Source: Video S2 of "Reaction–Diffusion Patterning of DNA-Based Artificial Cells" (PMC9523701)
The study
The authors build membraneless artificial cells from synthetic DNA; no living cells are filmed. Cholesterol-modified four-way DNA junctions self-assemble into porous, roughly spherical condensates 10-40 µm across. Each junction carries a single-stranded 'base' strand, a binding site for 'patterning' strands added to the surrounding solution.

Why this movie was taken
It is the simplest case, with one patterning strand only: p8, the longest (40 nt), labelled with Alexa 488 (green) and added in excess over the binding sites. The condensate starts with no patterning strand bound. Green reports p8; excess p8 in solution is not visible because binding sites in the condensate are far more concentrated. Zoomed-in confocal view of a single condensate, one panel. The printed clock runs from 2 min 45 s to 1 h 49 min 48 s over 52 frames (about 2 min apart if evenly spaced). Time zero is probably exposure to p8; recording starts after a delay. Scale bar 20 µm.

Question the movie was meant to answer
How is the p8 signal distributed in the condensate, and does this change over time?

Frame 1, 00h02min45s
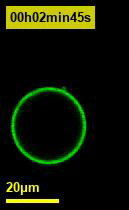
The condensate is a membraneless artificial cell: cholesterol-modified four-way DNA junctions held together, probably through clustering of their hydrophobic cholesterols, into a porous network about 29 µm across. Every junction displays a single-stranded base strand, so binding sites should fill the whole volume. The Alexa 488-labelled p8 must enter from solution, diffuse through the pores and hybridise to free base strands. At 40 nt it is the longest patterning strand, so it probably moves slowly, and each free site it meets can capture it. Because p8 is in excess, the sites could eventually all fill; the experiment asks whether binding advances inward as a front or spreads diffusely, and how quickly.

At 2 min 45 s, p8 has loaded only the outermost shell, a bright layer roughly 1.5-2 µm thick, while the interior is dark. That fits capture outpacing diffusion: incoming strands bind the first empty sites they reach, leaving almost none to travel deeper. The shell is nearly even all round, as expected if p8 arrives from every side, and its inner edge fades slightly over a short distance. A single frame cannot exclude a core that p8 can never enter; inward movement of the shell's inner edge would argue against that.

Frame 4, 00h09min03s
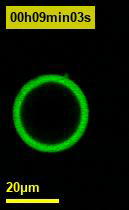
P8 binding is advancing inward as a front. The loaded shell has thickened steadily from about 1.5-2 µm to just over 3 µm, while the condensate's outer diameter has barely changed. The shell has therefore grown by filling deeper base strands, not by adding material outside. The labelled band is fairly even from its surface to near its inner edge and no brighter than before, which suggests that the sites behind the front are close to full. Newly arriving p8 probably diffuses through this occupied layer and is captured at the first free sites beyond it, keeping the core dark and the boundary fairly narrow.

This inward movement weakens the idea of a fixed barrier beneath the original shell, though the remaining core is still untested. The roughly 1.5 µm advance in 6 minutes is far slower than free diffusion of a short DNA strand, consistent with hindered passage through the pores plus repeated capture. The front stays concentric, so the network appears similarly permeable all round.

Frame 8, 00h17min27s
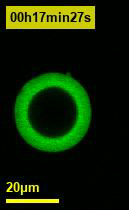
The p8 front keeps moving inward without stalling. The loaded shell thickens from about 3 µm to just over 5 µm, while the unlabelled core shrinks from roughly 23.5 to 19 µm across and stays dark and concentric. The front advances about 0.25 µm per minute, close to its earlier pace, although p8 now has a longer path through the occupied shell. Geometry probably offsets that delay: each deeper layer has less area and fewer base strands to fill. If the condensate is spherical and cut near its middle, the labelled share of its volume rises from about half to three quarters, so uptake per minute is actually falling.

The oldest, outermost part of the shell loses roughly a quarter of its signal and is now clearly dimmer than the band just behind the front. In the wide view of the same field, neighbours from about 11 to 42 µm across lose rim signal over the same minutes, so the cause is common to the chamber rather than particular to this condensate. Photobleaching, a drift in illumination, or loosening of the network by added DNA charge could all do this; the outer diameter grows by only 1–2%, too little to dilute the whole network that much.

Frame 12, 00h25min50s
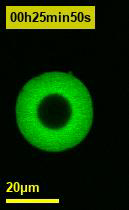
The p8 front converges on the centre and now moves somewhat faster, as the unlabelled core shrinks steadily from about 19 to 13 µm across and the loaded shell thickens to about 8.5 µm. That is about 0.35 µm per minute, up from 0.25. In a mid-plane slice of a sphere, the labelled share of the volume rises from roughly three quarters to nine tenths, so uptake averages about a fifth below the previous interval and drops further toward its end.

If diffusion through a loaded shell of constant permeability were the only brake, average uptake should have roughly halved as that path lengthened. Entry from solution at the outer surface is therefore probably a sizeable limit as well, or occupied network passes p8 more easily, perhaps because added DNA loosens it. The rim itself dims little further while the newly loaded deeper layers are brighter, so the gradient toward the surface is clearer. That is less like continuing bleaching of the old layers; looser outer packing, or blur from neighbouring planes brightening the deeper shell, would fit. The outer diameter grows by only about 1%.

The boundary remains narrow and concentric, so capture still outpaces inward diffusion.

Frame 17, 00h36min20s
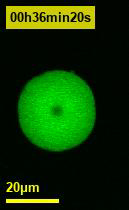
The p8 front has nearly reached the centre: almost the whole condensate volume in this section is now loaded, and no large impermeable core exists. The unlabelled core shrinks without pause from about 13 µm across to a dim spot of about 4 µm, staying central. Its outline softens and its middle rises to more than half the brightness around it, either because p8 arrives from all sides or because a core this small is blurred by labelled material above and below.

The front accelerates throughout, from just under 0.4 to about 0.6 µm per minute, as the layers left to fill become tiny. By volume, uptake falls to less than half its previous rate. A supply held steady by the outer surface alone should have sped the front up several-fold, so diffusion through the lengthening loaded shell must also be slowing p8; probably both brakes act.

The section widens by about another 1%, continuing its slow growth. In the wide view the smallest neighbours' sections shrink meanwhile, so part of this growth probably comes from a shifting focal plane rather than swelling. The dimmer periphery persists at a steady level, its cause unresolved.

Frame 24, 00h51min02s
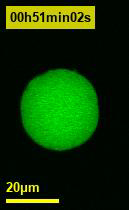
The p8 front has collapsed onto the centre, so the condensate's accessible base strands are now probably close to fully occupied. The last core, about 4 µm across, is essentially gone within roughly 2 minutes, by 38 min 26 s, so the front finished at about 1 µm per minute or faster, although blur makes so small a core hard to time. That final rush is expected even when diffusion through the loaded shell limits supply, because the remaining core held less than 1% of the condensate's volume and very few sites.

This leaves no resolvable region closed to p8 in the section. For the following 12 minutes the distribution stays put, with no new zones, as expected for 40-nt duplexes stable enough to hold p8 in place. With only one patterning strand, nothing competes to displace it. The section widens by a little under 1% more, so its slow growth has not quite ended.

The dimmer periphery remains as a smooth gradient, brightest centrally. Since p8 is still in excess, the periphery probably is not waiting to fill. It also loses no further signal, which argues against ongoing bleaching; looser packing or out-of-plane light remain possible explanations.

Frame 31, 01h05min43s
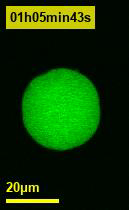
The loaded condensate has settled into a near-steady state: the p8 distribution does not visibly change over these 15 minutes, and the section reaches about 30 by 31.5 µm with its slow growth almost stopped. Its base strands are probably essentially full, so excess p8 outside has nowhere left to bind. Any exchange between bound and free labelled p8 would be invisible here, so constant signal alone does not prove that individual strands stay put.

The dimmer periphery persists without an overall loss of brightness, apart from a brief dip at about 1 h 01 min that neighbouring condensates share and that therefore comes from the imaging. This weakens bleaching as its main cause: bleaching strong enough to dim the older outer layer during filling should since have dimmed the whole condensate. Looser outer packing or out-of-plane light now seem likelier.

The slightly uneven outline, with a flattened flank and small surface bump, also fails to round up, suggesting that the cholesterol-linked network is gel-like or relaxes very slowly.

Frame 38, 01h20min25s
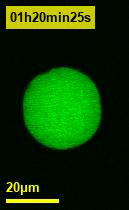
The condensate remains at its loaded plateau: p8 still fills the whole network with the same gentle decline toward the periphery, and neither overall brightness nor size (about 30 by 31.5 µm) clearly changes. More than 40 minutes after the front closed, no p8-poor zone has reappeared, so any net loss of strands is too small to see. That fits a 40-nt duplex with excess p8 outside to replace any strand that leaves.

The only change is in the outline. The small surface bump gradually fades, while the flattened flank becomes a slightly clearer shallow notch. Surface relaxation should smooth both. In the wide view, sections through the smaller neighbours are slowly shrinking while the largest hold their size, so the focal plane is probably creeping through the field and showing a different level of the condensate, which also drifts sideways by less than 1 µm. The bump is therefore poor evidence for gel-like behaviour; the persistent notch and non-circular outline still support a network that relaxes very slowly.

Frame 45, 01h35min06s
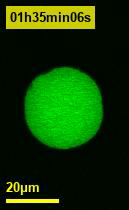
The loaded condensate stays at its plateau: p8 fills the whole network with the same gentle decline toward the periphery, and neither brightness nor size (about 30 by 31.5 µm) clearly changes. Nearly 57 minutes have passed since the front closed, longer than filling itself took. Slow completion of binding therefore becomes an even less likely cause of the dimmer rim, leaving looser outer packing or out-of-plane light.

The notch in the flattened flank becomes gradually more distinct, reaching only about 0.3–0.4 µm deep, while the condensate drifts less than 1 µm. Surface tension should fill in a notch, and small neighbours in the wide view keep presenting smaller sections, so the focal plane is probably still creeping and reaching a deeper part of an existing dent. Turning of the condensate or real local deformation cannot be excluded from one optical section. Because the section may be changing, the notch is weak evidence for slow relaxation, although the outline as a whole still shows no sign of rounding up.

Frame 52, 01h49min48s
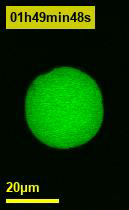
The condensate ends the movie at the same plateau: p8 fills the network from surface to centre with the familiar gentle decline toward the rim, and size (about 30 by 31.5 µm) and brightness show no sustained change. The shallow notch persists without clearly deepening. Small neighbours in the wide view still shrink in section, so the focal plane is probably still moving and the notch may simply have a similar depth over this level.

The loaded state has now lasted about 71 minutes, nearly twice as long as filling took. The sharp shell-and-core pattern was therefore transient: it existed only while free base strands remained ahead of the front, capturing p8 faster than it could diffuse inward. Once those sites were occupied, a single excess strand had no means of keeping zones apart. A competing strand is not enough by itself to make zones last: in the companion movie with p1 and p8, p8 replaces p1 inward until no p1 zone is left. Durable zones appear instead where a 'stop' strand is added, and persist there for almost nine hours. This movie does not show whether bound p8 exchanges with p8 in solution, or what causes the dimmer rim.

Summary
The condensate is a porous network of cholesterol-linked DNA junctions whose base strands capture p8 diffusing in from solution. Capture outpaces diffusion, so binding advances as a sharp front: outer sites fill first, and later strands must cross the occupied layer to reach free ones. At 2 min 45 s, p8 occupied a shell about 1.5-2 µm thick around an unlabelled interior. The shell reached about 3 µm by 9 min and exceeded 5 µm by 17 min, leaving a core about 19 µm across. That core shrank concentrically to 13 µm at 26 min and a dim 4 µm spot at 36 min, then closed by 38 min 26 s. The front sped up steadily, from about 0.25 to 0.6 µm per minute, partly because few sites remained in the small core. From then until 1 h 49 min 48 s, p8 filled the whole section with a gentle decline toward the rim. The sites are probably nearly full, although occupancy was not measured and exchange between bound and free p8 would be invisible.

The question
The p8 distribution does change. It begins as a peripheral shell (2 min 45 s), becomes a thick shell around a sharply bounded unlabelled core (17 min 27 s), and fills the section by about 38 min. The frames at 51 min, 1 h 20 min and 1 h 49 min show no zones returning, so with p8 alone the shell-and-core pattern is transient. The movie answers this clearly for one condensate, and its neighbours in the wide view of the same field fill the same way, the smallest within 10 minutes. It answers the mechanism only partly: the moving sharp boundary supports diffusion with rapid capture, but the movie shows neither the occupancy of sites nor the turnover of bound strands. Competition alone does not make zones last: with p1 present as well, p8 still takes over the whole condensate in a companion movie, whereas zones persist for almost nine hours where a stop strand is added.

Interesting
1. The condensate's section widened by about 5%, from about 29 by 29.5 to 30 by 31.5 µm, mostly during filling and then more slowly until about an hour. Added DNA charge and bulk may swell the network: neighbours of all sizes widen slightly between 9 and 17 min. Later, small neighbours shrink in section while large ones still grow, which is what a shifting focal plane would give. Confidence is low that more than 1-3% is swelling. Three-dimensional stacks at different salt concentrations, with an independently labelled scaffold, would test it.

2. The front advanced slower early and faster midway than a simple diffusion-limited shrinking core of constant permeability predicts, if p8 was added at clock zero. Adding a resistance at the surface to diffusion through the shell follows the core to within about 2 minutes, but loading that loosens the network, slow mixing of p8, or local depletion by many condensates filling together could look similar. Confidence is low to moderate. Photobleaching recovery with a non-binding tracer strand, in empty and loaded condensates, and a measure of free p8 nearby would separate these.

3. The rim loses nearly a third of its signal between about 7 and 25 min, then holds steady or recovers slightly, and it stays roughly a third dimmer than the centre. Neighbours about 11 to 42 µm across do this together, so the early fall is a chamber-wide event, such as an illumination change or early loosening. Steady bleaching should have continued, and out-of-plane light does not explain a rim losing signal. The lasting gradient could still be looser outer packing or less out-of-plane light near the edge. Confidence in a real density difference is low. Ratio imaging of p8 against a scaffold label, with blur-corrected stacks, would decide.

